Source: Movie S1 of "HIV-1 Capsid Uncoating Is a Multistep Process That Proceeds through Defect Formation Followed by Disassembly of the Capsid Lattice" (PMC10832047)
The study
The authors put two fluorescent labels in HIV-1 pseudoviruses and follow single cores in living cells. CA*, capsid protein click-labelled with the dye SiR-tetrazine, reports the capsid shell. iYFP, a fluid-phase protein trapped inside the core, reports whether the shell is intact.

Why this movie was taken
It follows a core in the cytosol; a companion movie covers cores at the nuclear edge. The cells are living human GHOST(3) osteosarcoma cells expressing SNAP-Lamin B1, a nuclear envelope marker stained with a SNAP dye. The virus carries VSV-G envelope protein. Colours are not stated; red is probably CA*, green iYFP and blue lamin (unsure). The white arrowhead presumably marks the core of interest. The paper says large double-labelled foci in the cytosol are likely unfused viruses in endosomes. Confocal, 10 z-planes 0.5 µm apart, about 10 s per time point; probably shown as a projection. The printed clock, 00:30 to 00:48, appears to be hours:minutes after infection. Scale bar 2 µm.

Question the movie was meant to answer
What happens to the two signals of a single cytosolic core over time, and when does each change, if at all?

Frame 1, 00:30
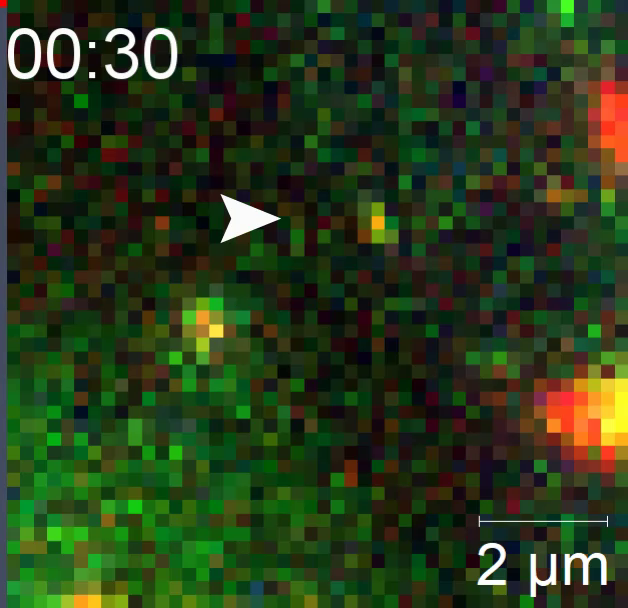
An HIV-1 core is a cone of roughly 1,500 capsid proteins, about 100 nm long, enclosing the RNA genome and reverse transcriptase. VSV-G normally brings the virion into an endosome, where acid triggers fusion and releases the core into the cytosol. The closed shell shelters reverse transcription and carries the genome toward the nucleus, but must eventually open to free the DNA. Fusion should also release the iYFP outside the core, leaving only a dim, trapped fraction. Later loss of iYFP with CA* retained would mean that the shell has breached without falling apart; loss of CA* would mean that the lattice itself is disassembling. The two signals are told apart here as in the study's companion movies, where captioned integrity loss removes iYFP and leaves CA* on the core.

At 30 minutes, the core ahead of the arrowhead carries both labels in a spot less than about 0.6 µm across, so the shell is probably still closed around its iYFP. Its weak signal fits a single core after fusion, although fusion itself is not shown. A second small double-labelled particle lies nearby, while the much larger, brighter foci, rich in iYFP, are probably unfused viruses gathered in endosomes. No lamin rim is evident around the core, consistent with a cytosolic location. The diffuse haze in the CA* channel is probably SiR dye held nonspecifically in the cytoplasm; the same channel shows a haze beside the nucleus in the companion movies.

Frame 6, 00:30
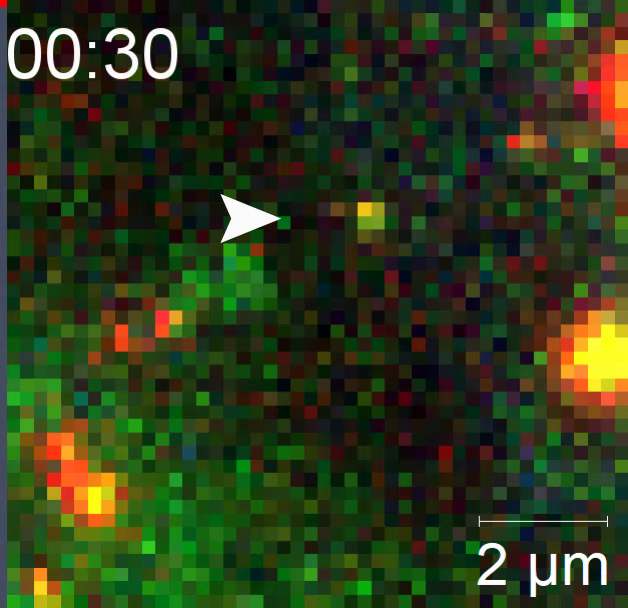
The core ahead of the arrowhead keeps both labels and hardly moves, shifting by about 0.2 µm over a time too short for the clock to advance. Its shell is therefore probably still closed. The mix of CA* and iYFP varies between time points, but by no more than the noise expected from so few fluorophores. Staying put suggests that the core is tethered or hindered by crowded cytoplasm, since a free 100 nm particle would probably wander farther.

The larger foci are more mobile: one on the side away from the nearby bright focus advances by more than 1 µm and looks elongated, as expected if motors are carrying virus-loaded endosomes along microtubules.

The neighbouring particle I called double-labelled now shows iYFP spots about 1 µm from a diffuse CA*-channel patch, so it may not be one core. Capsid protein freed from a core would disperse within a fraction of a second rather than form a patch, so separate structures, or motion between channel exposures, are likelier than a core coming apart.

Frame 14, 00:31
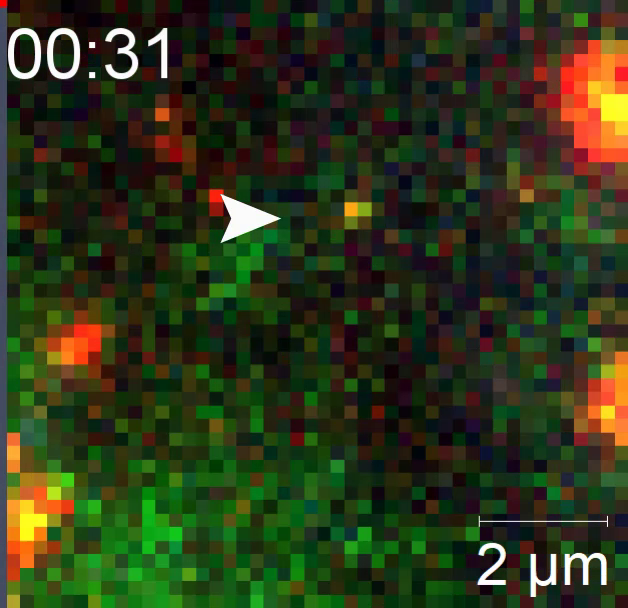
The core keeps its shell CA* and trapped iYFP together for most of another minute, so its capsid has probably neither breached nor begun to shed its lattice. The balance of the two labels wavers from one time point to the next without a trend. The core again strays by no more than about 0.4 µm, while the large foci toward the bright side move by about half a micrometre, so it is not being carried along with them and still looks tethered or caged.

On the opposite side, the multi-virus foci converge, then separate by micrometres within tens of seconds. This fits motor-driven endosomes meeting and parting, although individual identities cannot be followed at this frame rate.

The diffuse CA*-channel patch stays near its place after the iYFP spots beside it have gone, which supports a separate structure, probably one holding SiR dye, rather than a core coming apart. New iYFP-only spots near the arrowhead are seen just once. They could be several poorly click-labelled particles or one moving between z-planes, and with the core keeping its own iYFP they are not evidence of opening.

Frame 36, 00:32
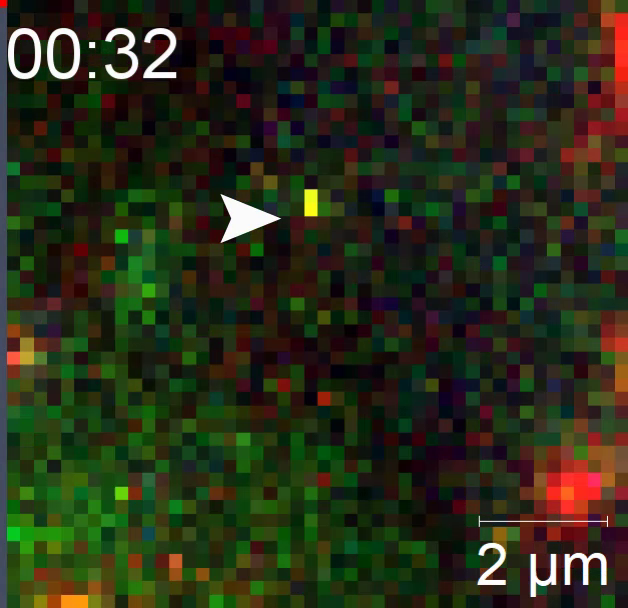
The core keeps CA* and iYFP together in every time point, so its shell is probably still closed. Its recent look, both labels concentrated in one compact spot, shows no gain or loss beyond the earlier flicker.

What changes is its motion: the core creeps toward the arrowhead by about 0.7 µm in small, same-direction steps. At roughly 0.01 µm/s, this is far slower than sustained motor runs, and too consistent for simple caged jitter. "Tethered in place" therefore needs revising: the core is more likely attached to, or enclosed in, something that itself drifts, such as cytoskeleton or flowing cytoplasm. The diffuse CA*-channel patch, previously described as stationary, shifts the same way by over 1 µm, while the large foci on the other side do not follow, arguing against simple stage drift.

Those foci move over micrometres and partly leave view. One now looks iYFP-rich with little CA*, perhaps from poor click-labelling; because it still holds iYFP, it gives no sign of fusion or iYFP release.

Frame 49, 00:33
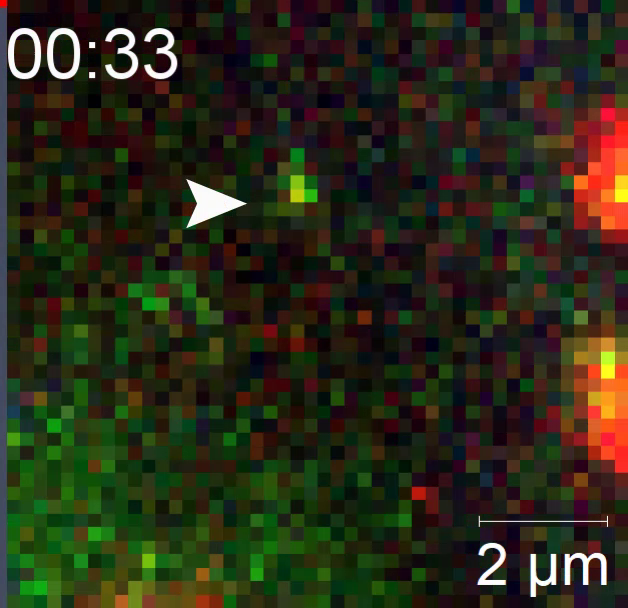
The core probably still has a closed shell at 33 minutes: its CA* stays concentrated at one place through every time point and iYFP stays with it. iYFP falls to roughly half its usual level at one time point, then largely recovers at the next. Trapped cargo that has escaped would not come back, so noise or a focus shift explains the dip better than a breach. The labels often sit about 0.2 µm apart, probably through motion or offset between channels, because a 100 nm core cannot be resolved this way.

The slow creep has largely stopped, with the core now straying only about 0.2 µm, so it again looks tethered or caged. The diffuse CA*-channel patch moves about 0.5 µm without it, weakening my suggestion that both ride the same drift.

On the side away from the haze, large foci enter and leave view within tens of seconds, consistent with mobile endosomes. Foci there vary between iYFP-rich and double-labelled, perhaps as differently loaded endosomes overlap, so this does not show fusion.

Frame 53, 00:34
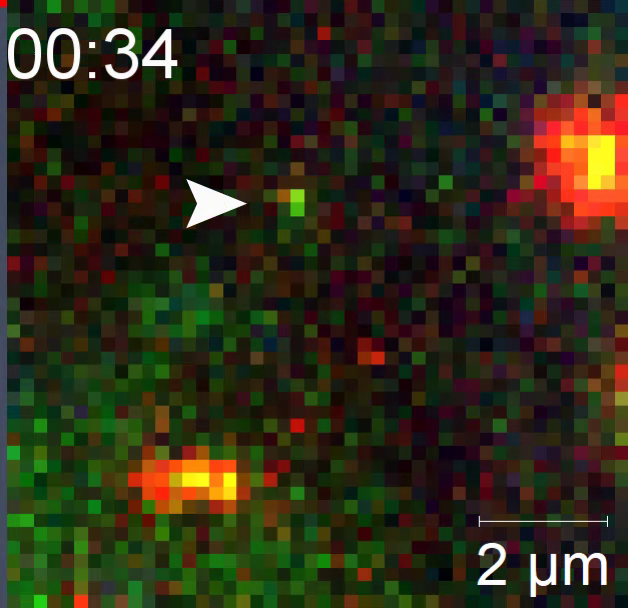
The core still holds CA* and iYFP together at 34 minutes, so its shell has probably neither breached nor come apart. iYFP is back at its usual level and the two labels balance in one compact spot, then CA* dominates once more with iYFP beside it. Such reversible swings suggest noise, focus or small movements between exposures, not escape of the cargo. The core shifts by only about 0.2 µm and still looks tethered or caged.

The large foci move much more. On the haze side, an iYFP-rich focus and a double-labelled one enter view, then appear as one elongated body over 1 µm farther in, as if endosomes travel together or join. They remain more than 4 µm from the core, which does not follow. Two iYFP-only spots appear just once, too briefly to identify; they may be poorly click-labelled particles.

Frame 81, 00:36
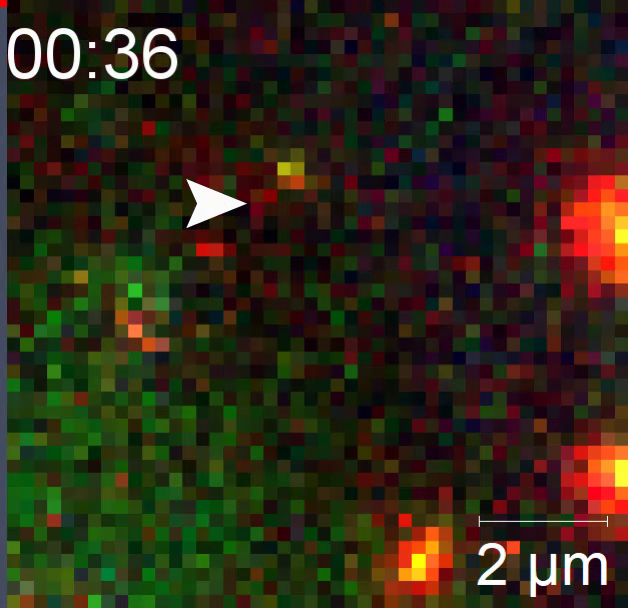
The core still holds its CA* shell and trapped iYFP together at 36 minutes, so its capsid has probably neither breached nor disassembled. iYFP sags during 00:34 to 00:35, leaving CA* dominant, and then recovers fully, so the labels balance again now. This is the same reversible flicker as before.

What changes is position: after a brief pause, the core creeps about 0.5 µm, mostly sideways off the line the arrowhead points along, then settles. At roughly 0.005 µm/s this is again far slower than a sustained motor run. The nearest large bright focus shifts about 1 µm the opposite way, so stage drift alone cannot explain it. The core is probably loosely held by a slowly shifting local environment, though slow confined diffusion is also possible.

Other large foci travel micrometres between time points, as expected of motor-driven endosomes, and pass within about 2.5 µm without carrying the core along. An iYFP-only spot now lies under 2 µm away, but since the core keeps its own iYFP, this is not escaped cargo.

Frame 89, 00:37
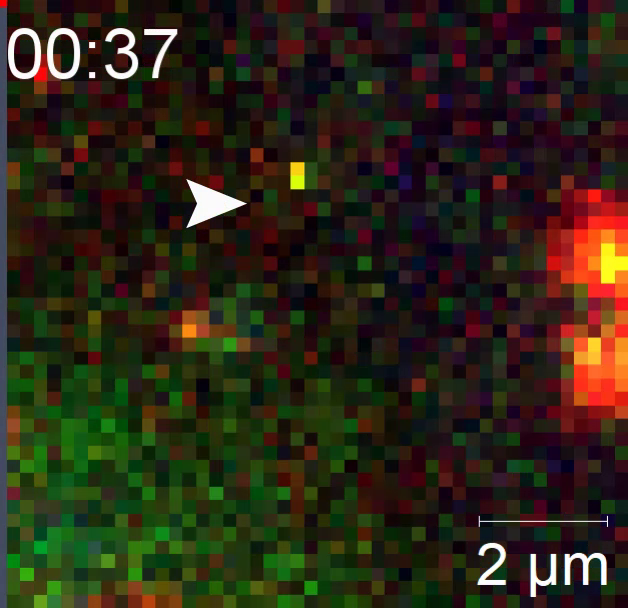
The core still carries CA* and iYFP in one compact spot at 37 minutes, so its shell has probably neither breached nor come apart. Both labels dim together, then return brightly. A reversible joint dip suggests focus or noise rather than opening, which would lose iYFP for good. The core strays by no more than about 0.4 µm, so it again looks loosely held.

On the side away from the haze, the two large foci close from about 5 µm apart to 1.5 µm within roughly 30 s and now abut. Their opposite directions exclude simple stage drift and fit motor-driven endosomes, although fusion between them is not shown.

The diffuse CA*-channel patch and iYFP spots beside it move together by about 2 µm and partly back. This revises my view that they are separate structures: probably one mobile compartment holds both SiR dye and virus. It passes under 2 µm from the core without carrying it along.

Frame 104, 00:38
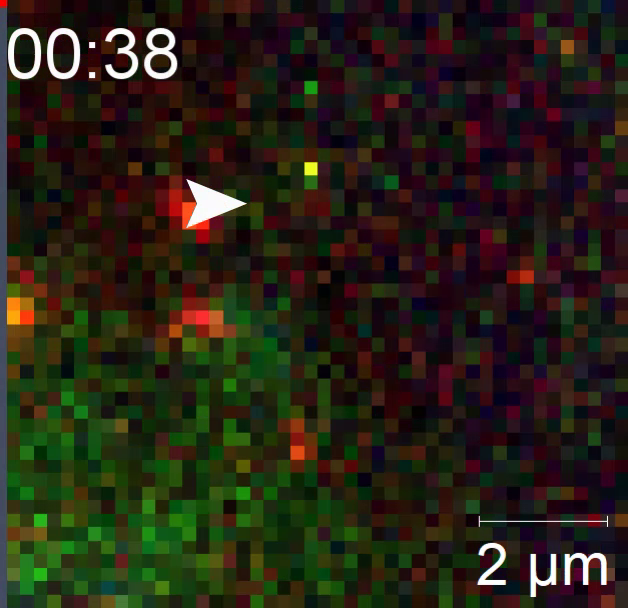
The core probably still has a closed capsid at 38 minutes: CA* and iYFP stay within about 0.2 µm of each other throughout and now coincide in one bright point. iYFP weakens around the turn to 00:38 and then partly recovers, with no lasting loss. The core shifts by only about 0.2 µm, so it still looks loosely held.

Its surroundings are much busier. The two abutting large foci on the side away from the haze draw into what looks like one body, then are out of view within tens of seconds. Their fusion remains unproven, since they could simply overlap. On the haze side, a double-labelled focus comes in by about 2 µm between time points, shifts sideways, briefly splits or elongates, and is then gone, as expected of motor-driven endosomes.

iYFP-rich spots recur behind the arrowhead, about 2 to 3 µm from the core, so they are probably real particles. With the core's own iYFP retained, they are not escaped cargo. The iYFP spots beside the CA*-channel patch persist as the patch blurs into the haze, leaving a shared compartment plausible but unproven.

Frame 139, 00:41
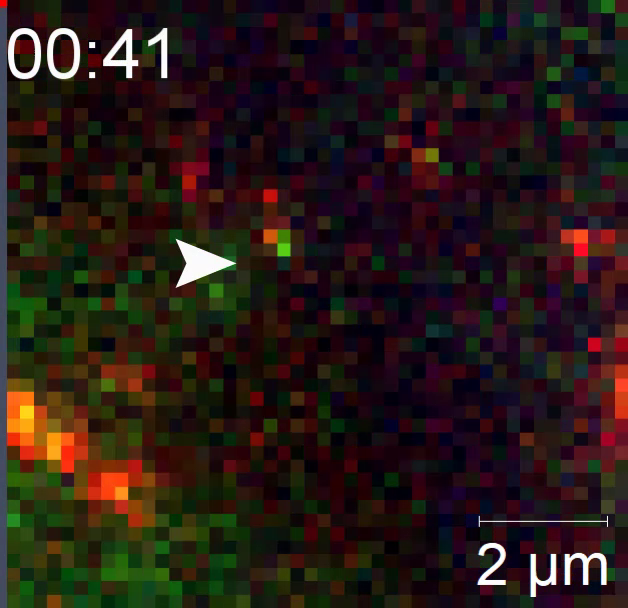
The core now makes its largest move so far, about 1.3 µm toward the haze, most of it during a minute or so from about 00:39 to 00:40. The steps largely share one direction, and the average, roughly 0.01 µm/s, is still far below a sustained motor run. "Loosely held" now fits only the pauses: the core is probably carried by slowly shifting cytoplasm or cytoskeleton, though brief motor steps or hindered diffusion remain possible.

Just before it sets off, an iYFP-rich particle with little CA* meets it: the particle closes from over 1 µm away, overlaps the core around 00:39, and lies less than 1 µm off on another side moments later. The meeting briefly swells the iYFP at the spot, so that rise is not the core's own. It may be a passing endosome, and whether it nudged the core is a guess.

The shell probably stays closed, because iYFP travels the whole way with CA* at or beside it. Both labels are dimmer during the move, within their usual flicker. On the haze side, large foci cluster and end in a line over 2 µm long, as endosomes sharing a microtubule might.

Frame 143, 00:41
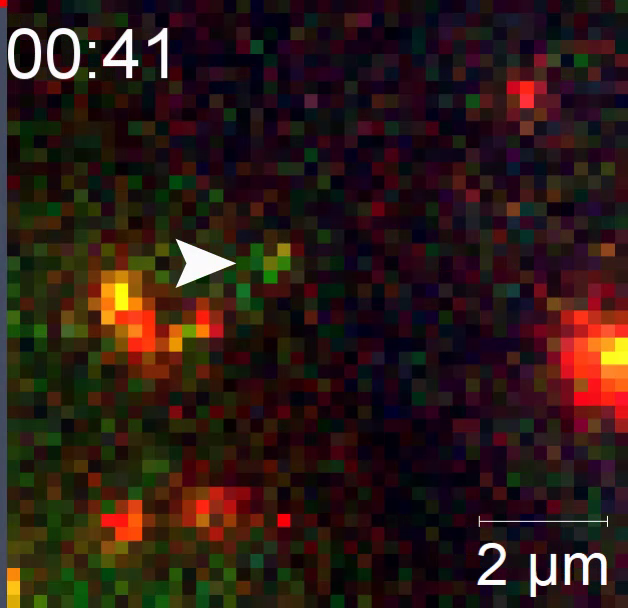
The core has stopped its earlier drift, straying only about 0.2 µm, and still holds both CA* and iYFP, so its shell has probably not breached. Both labels end less sharply concentrated: CA* scatters over several neighbouring points and iYFP peaks lower, but the total of iYFP around the core does not fall. This looks like blur or slight defocus rather than escape of cargo or loss of lattice. An iYFP-rich spot near the arrowhead's tip, under 1 µm from the core, appears at a single time point, so it is not evidence of release.

Around the core, endosome-like foci move fast. On the haze side, the line seen earlier breaks into clusters, and one double-labelled group appears to advance about 1.4 µm in one step, roughly 0.1 µm/s or more, consistent with motor transport. Foci now lie about 1.5 µm from the core without it following. On the opposite side, a very bright double-labelled focus comes further into view, probably an endosome packed with virus.

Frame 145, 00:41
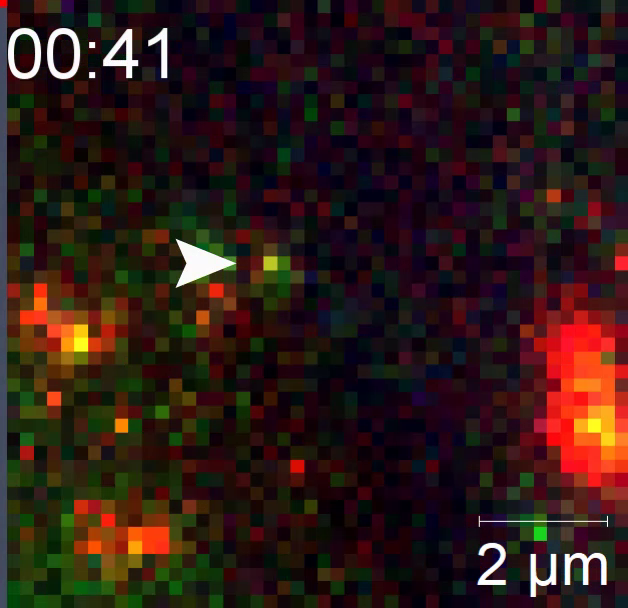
The core's two labels coincide again in one bright point, both sharper than at the last time point. The earlier blur was therefore reversible, and the shell is probably still closed with its lattice in place. The core moves by no more than about 0.3 µm and remains in a pause.

Nearby foci shift much more in this single step. On the haze side, the brightest double-labelled focus retreats from the core by about 0.9 µm, while smaller iYFP-rich spots remain about 1 µm away. They may be left over from the group seen there before, but one step cannot establish identity. The core follows neither, so it is probably not physically linked to that compartment.

On the opposite side, the very bright focus is now an elongated body over 2 µm long, iYFP-bright throughout, with its CA* concentrated toward one end. This suggests several virus-loaded endosomes abutting, perhaps unequally click-labelled, or one smeared by motion during acquisition, rather than iYFP release.

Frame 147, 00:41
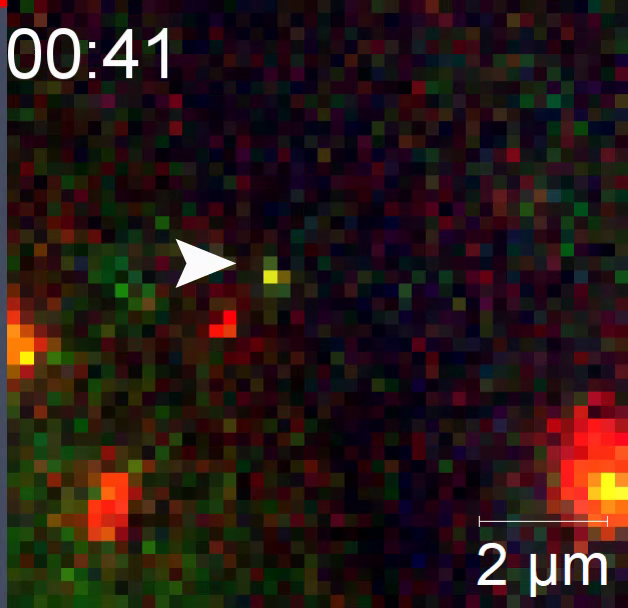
The core still carries CA* and iYFP together, now sharply in one bright point, so its shell is probably still closed. This is the second time point in a row with both labels coincident. The core shifts by about 0.2 µm and remains in its pause.

About 1 µm away, the scattered iYFP-rich spots give way to one compact iYFP-only spot. It cannot be cargo from this core, which keeps its own iYFP, and free iYFP would not stay compact; it is probably a particle with little click-labelled CA*.

The large foci keep moving. On the haze side, the brightest retreats another 0.9 µm or so, its second similar step away from the core, averaging near 0.1 µm/s, as expected of an endosome on a motor. On the opposite side, the elongated body shifts about 1 µm and shortens, still bright in iYFP, which again argues against iYFP release.

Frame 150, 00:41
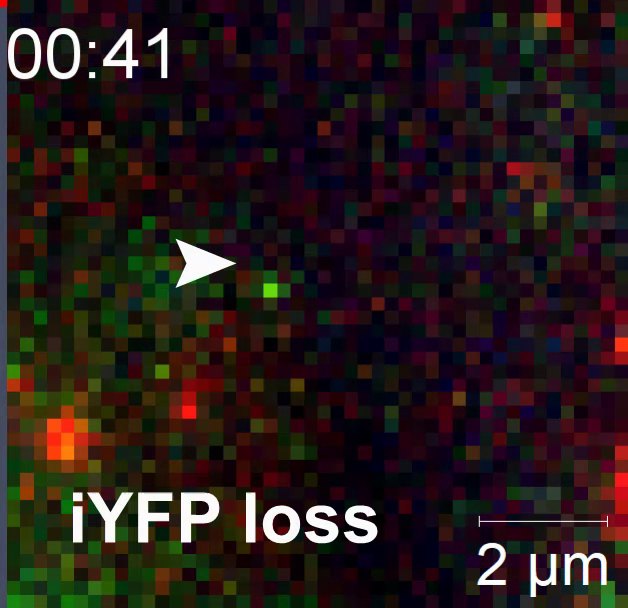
The core has probably just breached its capsid. Within one roughly 10 s step its iYFP drops to less than half, the lowest level so far, while CA* stays as compact and almost as bright as before, about 0.2 µm from where it was. A faint trace of iYFP is still centred on the CA* spot, so the release is caught nearly but not quite complete, and the authors caption this moment "iYFP loss". A hole large enough for iYFP would let the freely diffusing cargo escape well within one time step, while the rest of the lattice holds together.

Foci nearby keep their iYFP, so the drop is not a general loss of signal. Late fusion of an intact virion could also release iYFP at once, but it should take free capsid protein with it, and CA* does not fall noticeably.

This is still one measurement of a flickering label, and iYFP has recovered from milder dips, so it must stay low for the breach to stand.

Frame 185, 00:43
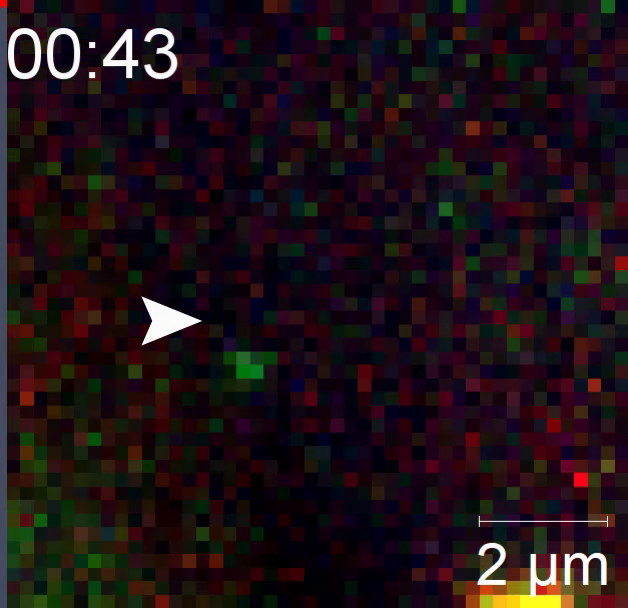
The core's capsid has very probably breached: iYFP falls to background and stays there at every time point from 00:42 to 00:43, whereas earlier dips recovered. The CA* spot persists as one compact body at the brightness it had before the loss, so most of the lattice survives the breach. That constancy also argues against late fusion of an intact virion, which would probably shed capsid protein left outside its core. Foci nearby still show iYFP, which argues against focus loss or general bleaching, though bleaching of so few trapped molecules is not excluded. In purified cores, too, release of a fluid-phase marker marks opening before the lattice is lost (PMC6039174).

CA* looks slightly more spread at the end, within its earlier flicker, so disassembly is not shown. An opening large enough to pass a roughly 27 kDa protein could also let small host proteins in.

The breached core drifts about 1.2 µm in small, mostly same-direction steps, near 0.01 µm/s as before, so opening has not visibly freed it. The haze-side double-labelled foci approach to about 1 µm and disperse without carrying it along. A fainter, more diffuse CA*-only patch appears about 2.5 µm away for some tens of seconds around 00:42; the core's own spot is continuous throughout, so the two are not confused.

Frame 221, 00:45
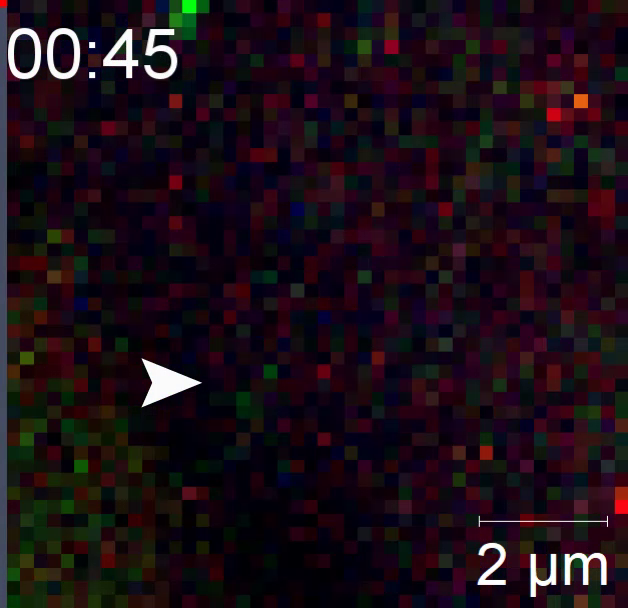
The core is now probably losing its capsid lattice, roughly three minutes after its shell breached. CA* stays compact and bright until about 00:44, dips and recovers once, then dims and spreads over several time points. By 00:45 only faint specks remain, no brighter than the surrounding noise. The fade takes roughly a minute, unlike the abrupt iYFP loss, as expected if CA subunits leave progressively from an already opened shell and disperse too thinly to detect. In purified cores, the opened lattice also decays gradually, with a half-life of about 70 to 100 s (PMC6039174).

The spot drifts only about 0.4 µm before fading, so it does not visibly run away. It could still have left the imaged depth, or bleached; the haze in the same channel fades too, but far less than the core does. A bright CA*-rich spot entering about 6 µm away shows that CA* remains detectable, but is too far to be confidently identified as this core. iYFP does not return.

